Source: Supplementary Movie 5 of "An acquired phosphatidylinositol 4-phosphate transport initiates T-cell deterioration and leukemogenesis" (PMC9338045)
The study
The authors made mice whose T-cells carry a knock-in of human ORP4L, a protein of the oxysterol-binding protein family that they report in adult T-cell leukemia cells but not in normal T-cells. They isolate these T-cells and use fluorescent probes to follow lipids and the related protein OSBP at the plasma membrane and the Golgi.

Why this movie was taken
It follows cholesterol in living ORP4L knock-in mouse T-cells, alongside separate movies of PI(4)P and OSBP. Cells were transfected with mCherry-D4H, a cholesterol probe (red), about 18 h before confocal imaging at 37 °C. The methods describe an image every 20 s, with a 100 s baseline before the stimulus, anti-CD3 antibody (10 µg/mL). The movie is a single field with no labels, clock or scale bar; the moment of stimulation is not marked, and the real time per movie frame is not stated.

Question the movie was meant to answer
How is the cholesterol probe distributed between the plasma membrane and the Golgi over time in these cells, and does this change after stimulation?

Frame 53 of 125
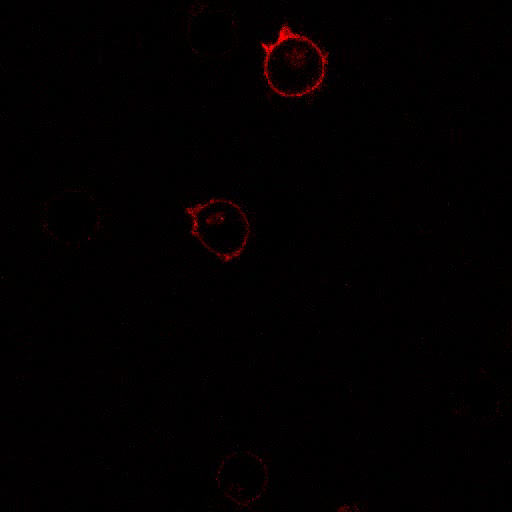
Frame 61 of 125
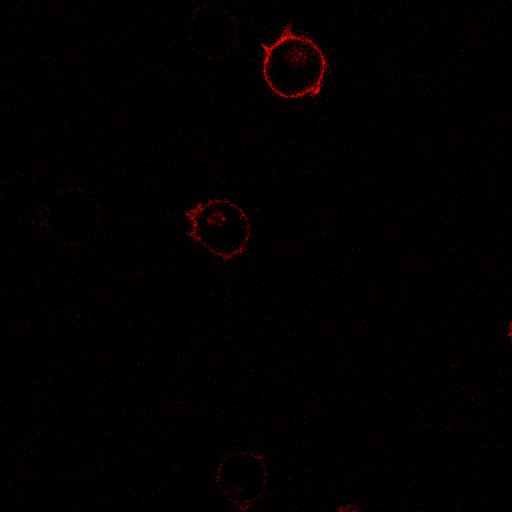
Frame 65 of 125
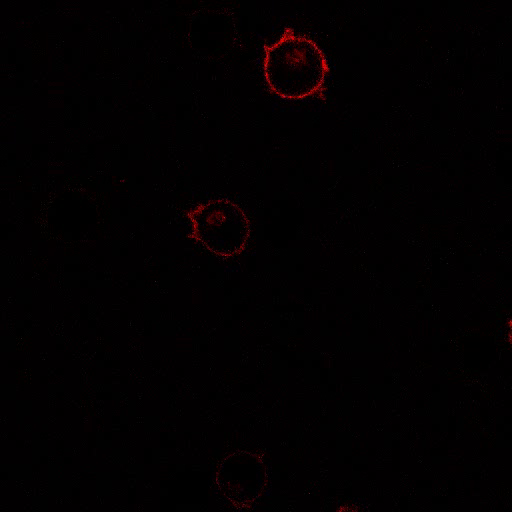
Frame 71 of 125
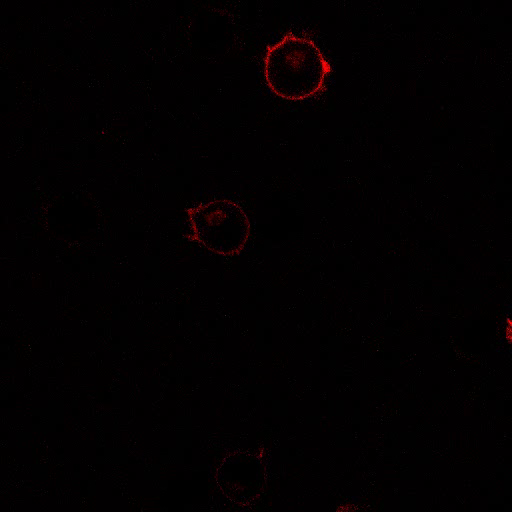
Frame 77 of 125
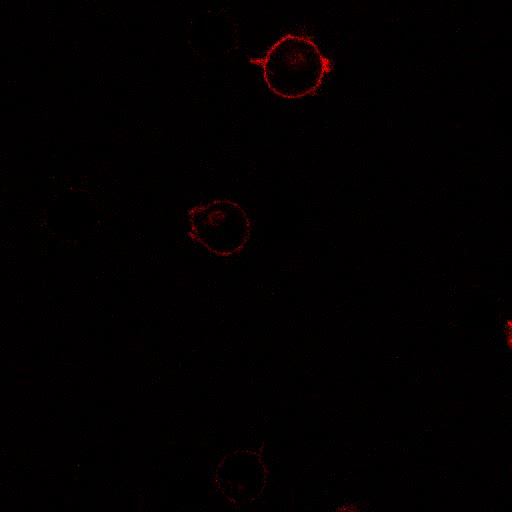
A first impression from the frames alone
The surface loses probe signal well before the interior gains it. Seen: the central cell's rim weakens from roughly frames 40 to 60 and becomes thin and broken by frames 82 to 96. Its cluster rises only from about frame 85 and gains a strong spot near frame 100. Established: D4-type probes bind cooperatively above a threshold of accessible cholesterol, and probe released into the cytosol should find another membrane quickly. Inference: a simple handover from surface to interior predicts coupled changes, so the delay suggests two steps. Surface cholesterol may first become inaccessible, for example through sphingomyelin sequestration, or enter dispersed endosomes too dim to see, and collect in the perinuclear compartment later. Bleaching combined with slow delivery is the dull alternative. The probe may also move without any rise in internal cholesterol, if a falling surface pool frees it to bind existing internal sites.

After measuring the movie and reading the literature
Cell surface dims minutes before interior brightens
In 3 of 3 T-cells that could be measured in this movie a cholesterol probe fades from the cell surface before it builds up inside, but the paper's own graph already shows this delay, and the movie cannot say where the lost surface signal goes in between.

Limits first: one D4H movie, one focal plane, three measurable cells, no unstimulated control. Bleaching, total probe and sphingomyelin sequestration could not be tested directly.

What was claimed: the central T-cell's surface loses cholesterol probe well before its interior gains it, suggesting a two-step route.

Is it there? Yes, in 3 of 3 cells with a visible cluster. The central rim is steady over frames 15-45, then falls to 0.42 of plateau; its cluster is lowest at 78 and clearly rises from about 95. The lag is about 20 frames in the top cell and long but poorly bounded in the dim bottom cell.

Does it show two steps? Not as proposed. The cluster does not wait at a constant level; it dims first in 3 of 3 cells. In the top cell rim and cluster fall together until about 82, so shared dimming could hide an early gain. This does not fully cover the central cell, whose rim falls further than its cluster by frame 78. The cluster/rim ratio is not an independent lag test, because it rises when the rim falls alone.

The free-probe intermediate, and to a lesser degree dim endosomes in the plane, make a testable prediction: interior signal should rise while the rim falls. By frame 78 the expected rise is 13-43, 9-28 and 5-16 grey levels; all three cells instead change by about -1.5. The same kind of measurement detects cytoplasmic OSBP haze in 5 of 5 cells of Movie 4. A late rise near the cluster comes with, not before, cluster gain.

Is it just bleaching? Probably not entirely. The plateau, stable rim width and one unidentified non-fading object argue against it, as do flat surface traces in the paper's knockdown cells. In its favour, 5 of 5 cells fade nearly in proportion.

Is it new? No. Fig. 3c plots surface cholesterol falling from about 5.5 min, while the Golgi trace dips, stays flat and rises near 7.5 min. The text gives the opposite changes but not the delay. Other D4H relocations are published.

Conclusion: a real, already plotted order of events. Its cause is untested; free cytosolic probe is disfavoured, sequestration and out-of-plane pools remain open. Internal gain looks like a few percent of surface loss (inferred geometry), so where the surface signal goes is the remaining question.

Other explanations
1. Released probe waiting free in the cytosol, including release after the surface sterol becomes inaccessible (about 7%). Against, 3 of 3 cells: loss by frame 78 should raise the interior by 13-43 (central), 9-28 (top), 5-16 (bottom) grey levels; cytoplasm near the cluster goes 2.3 to 0.9, 6.5 to 5.0, -0.1 to -1.7. Positive control: the same kind of interior measure sees OSBP haze rise by 5-14 in 5 of 5 cells of Movie 4. Black clipping limits the bottom cell most; the top cell reads well above black.

2. Sphingomyelin sequestration with the probe not appearing free (about 5%). Untested: the serine/D609 experiments read PI(4)P and PI(4,5)P2, not D4H.

3. Dim dispersed endosomes (about 13%). Against: same lack of a rise to frame 78. For: cytoplasm near the cluster rises late, central 0.9 to 5.2 and top 5.0 to 10.8 between 75-85 and 115-125, but with cluster gain, not before it, and partly cluster spread. Out-of-plane pools cannot be excluded.

4. Pure bleaching, gain or focus (about 15%). For: 5 of 5 cells fade near one factor. Against: plateau, edge object, rim width, cluster gain, knockdown traces.

5. Threshold effect of a dim cluster (about 5%). Against: same order with top-150 px and disk measures in 3 of 3 cells; for: near-coincident ratio onsets in 2 of 3.

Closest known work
PMC9338045 (source, opened) is nearest: same cells, probe and lag in Fig. 3c. Left as new: only per-cell lag spread, early joint dimming and the poor signal balance, all from 3 cells.
PMC7265315 (opened, passages): mCherry-D4H moves from plasma membrane to internal compartments in fission yeast after Arp2/3 inhibition; different organism and trigger, no lag seen in the passages read.
PMC8113574 (opened, passages): INPP5A loss lowers surface cholesterol and gives internal D4H-mCherry puncta partly in lysosomes; internal D4H need not be Golgi; no lag measured.
PMC10664280 (opened, passages): OSBP and PI(4)P waves at the trans-Golgi; surface D4H falls on OSBP silencing; no D4H lag in passages read.
PMC6257810 (abstract only): D4 binding depends strongly on context.

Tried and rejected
Cluster values in a check: refitted centres wandered, unusable; only rim width and edge object kept. 'Haze' in a check goes negative with codec-blackened blocks; a check's mean away from the cluster mixes in rim blur; a check medians replace both. Bleach correction from the faint cells: a small offset distorts them most. Debris in Movies 3 and 4 as bleaching reference: specks fade at different rates, identity unknown. Cluster/rim ratio as a stand-alone test of lag: rejected, it rises whenever the rim falls alone. Movies 1 and 2 not opened (other probes).

